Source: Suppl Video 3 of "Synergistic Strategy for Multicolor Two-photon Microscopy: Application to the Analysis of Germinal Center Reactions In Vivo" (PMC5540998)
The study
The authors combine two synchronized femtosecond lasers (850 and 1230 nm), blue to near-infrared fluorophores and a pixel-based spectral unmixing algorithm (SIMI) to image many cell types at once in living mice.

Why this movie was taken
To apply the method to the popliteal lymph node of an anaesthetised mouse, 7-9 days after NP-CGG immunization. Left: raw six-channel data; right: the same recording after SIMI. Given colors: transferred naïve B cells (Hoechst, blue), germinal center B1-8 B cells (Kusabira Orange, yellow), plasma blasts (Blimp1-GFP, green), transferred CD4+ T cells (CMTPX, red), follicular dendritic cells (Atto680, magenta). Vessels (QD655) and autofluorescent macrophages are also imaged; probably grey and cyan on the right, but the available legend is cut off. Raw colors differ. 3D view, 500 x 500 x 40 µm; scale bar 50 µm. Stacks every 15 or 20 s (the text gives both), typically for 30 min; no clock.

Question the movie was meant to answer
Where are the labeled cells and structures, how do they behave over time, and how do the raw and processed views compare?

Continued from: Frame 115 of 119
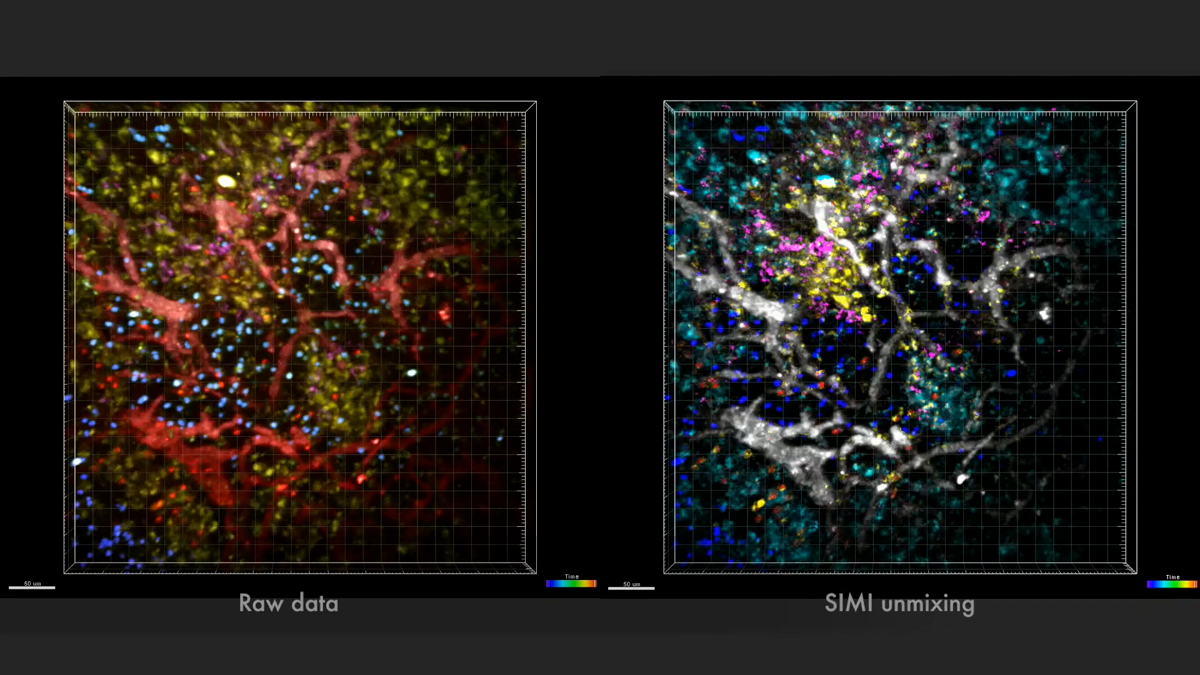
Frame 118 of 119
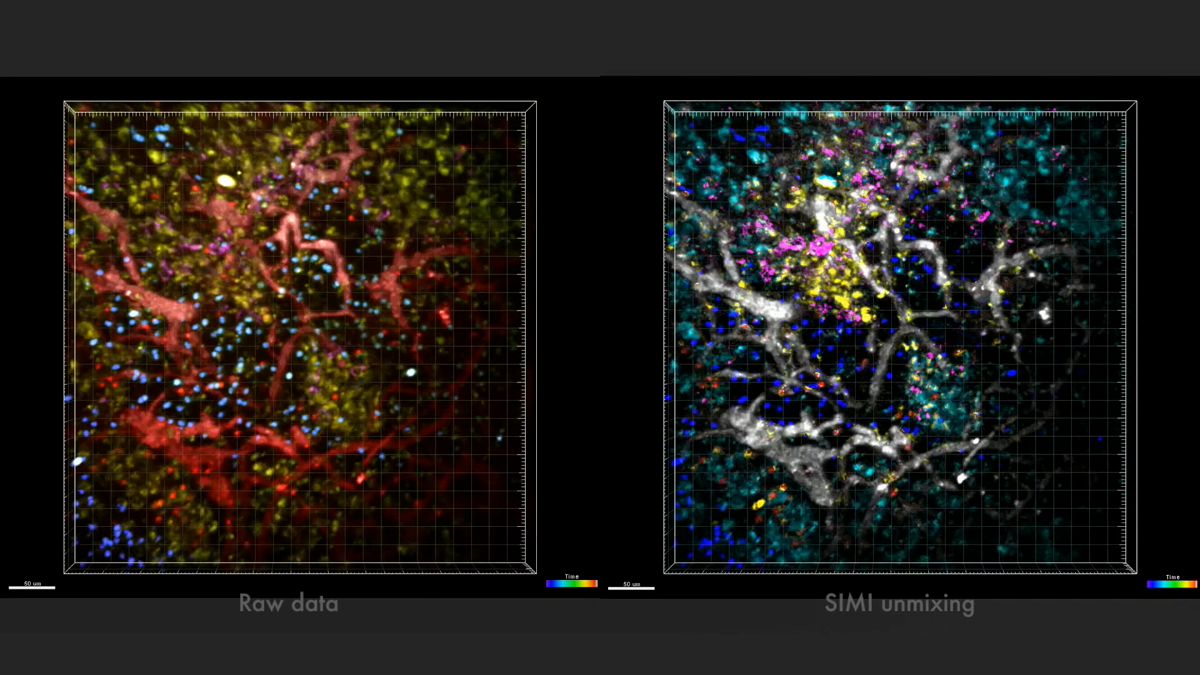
The germinal center ends the recording organised as it began, with two T cells inside it. Only the last step brings a new stack, 15-20 s. In the raw view, one T cell rests at the edge of the FDC clump and the other has been among the B1-8 cells for 4-5 minutes with little displacement; neither is clear after unmixing. B1-8 cells remain packed against the persistent FDC clump, and the bright two-lobed B1-8 signal at the cluster edge still has not moved. Naïve B cells lie between the branches and move about 1 µm.

In that stack, the curved vessel's arch brightens and the cross-branch among the naïve cells connects clearly to its junction. The link's repeated return supports a stable capillary network sampled unevenly in depth, although brief flow changes are not excluded. FDC signal at the cluster's opposite end thins, in the matching raw stack too, which is no evidence of remodelling.

Overall, the movie shows stable compartments around an anchored FDC scaffold, T cells that roam both around and within them, and naïve B cells that mostly stay put. Zone exchange, T-cell help and plasma blast exit are not demonstrated.

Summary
In germinal centers generally, B cells proliferate and mutate, then compete for antigen on follicular dendritic cells (FDCs) and for T-cell help. This movie shows the architecture and some of the traffic for that process, not its outcomes. From frame 1 to frame 118, Kusabira Orange B1-8 cells stay packed against and among an FDC patch, while naïve B cells lie mainly outside, between capillary branches.

The movie holds 40 stacks, about 10-13 minutes, one every three frames. T cells move most: individual T cells travel 50-57 µm, at about 10-16 µm/min when moving, and one leaves the edge capillary, skirts the cluster rim and enters the naïve B cells (frames 1-64). Naïve B cells are slow, a median of about 1.5 µm in 75-100 s, far below the 7.9 µm/min measured for transferred B cells in another popliteal node study (PMC9627044). The main FDC clump keeps its center while its outline fluctuates. Vessel segments fade and return within a few stacks, but the curved vessel and cross-branch are generally brighter after frame 79 than before. The whole field slides about 6-7 µm in steps, so uneven tissue movement through the imaged depth explains much of this; local flow changes remain possible.

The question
Largely answered for location. The unmixed view separates B1-8 cells, FDCs, naïve B cells, vessels and probable macrophages in frames 1, 28, 64, 97 and 118. I could not confidently identify plasma blasts.

Behaviour is partly answered. Many T cells and naïve B cells can be followed between stacks after removing the slide, and the authors' tracks on the same recording also show long T-cell and short naïve B-cell paths. Crowding may lose some fast cells. B1-8 motility, T-B contacts and zone exchange remain unknown.

The raw view runs one stack ahead of the unmixed view, so same-frame comparison misleads. Matched properly, vessel changes agree almost exactly, and the rise in FDC signal at frame 49 is in the raw data too. SIMI separates B1-8 cells from macrophages and T cells from vessels, but it hides T cells and a probable naïve B cell inside the bright germinal center.

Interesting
First, in the raw view a T cell stays among the B1-8 cells from frame 73 to the end, 4-5 minutes, and a second crawls about 22 µm to the FDC clump (frames 97-115). This could be T-cell surveillance of the light zone. I am confident of the positions in projection, not of contact; optical sections and calcium reporters would test it.

Second, naïve B cells are slow while T cells in the same tissue are fast, so general tissue damage is unlikely. Hoechst labelling, local confinement or antigen-driven changes are possible. One naïve B cell creeps about 25 µm to the cluster rim (frames 40-97), so they are not all immobile. A second label would separate these causes.

Third, the bright B1-8 signal at the cluster edge stays within about 1 µm of its place and resolves into two bodies about 10 µm apart (frames 70-73, 79, 94). Two touching cells are likeliest; a dividing pair or debris in a macrophage remain possible. Separately, a smaller B1-8 and FDC group persists among probable macrophages. It could be a second germinal center or an extension of the first; deeper stacks and GL7 staining would help.

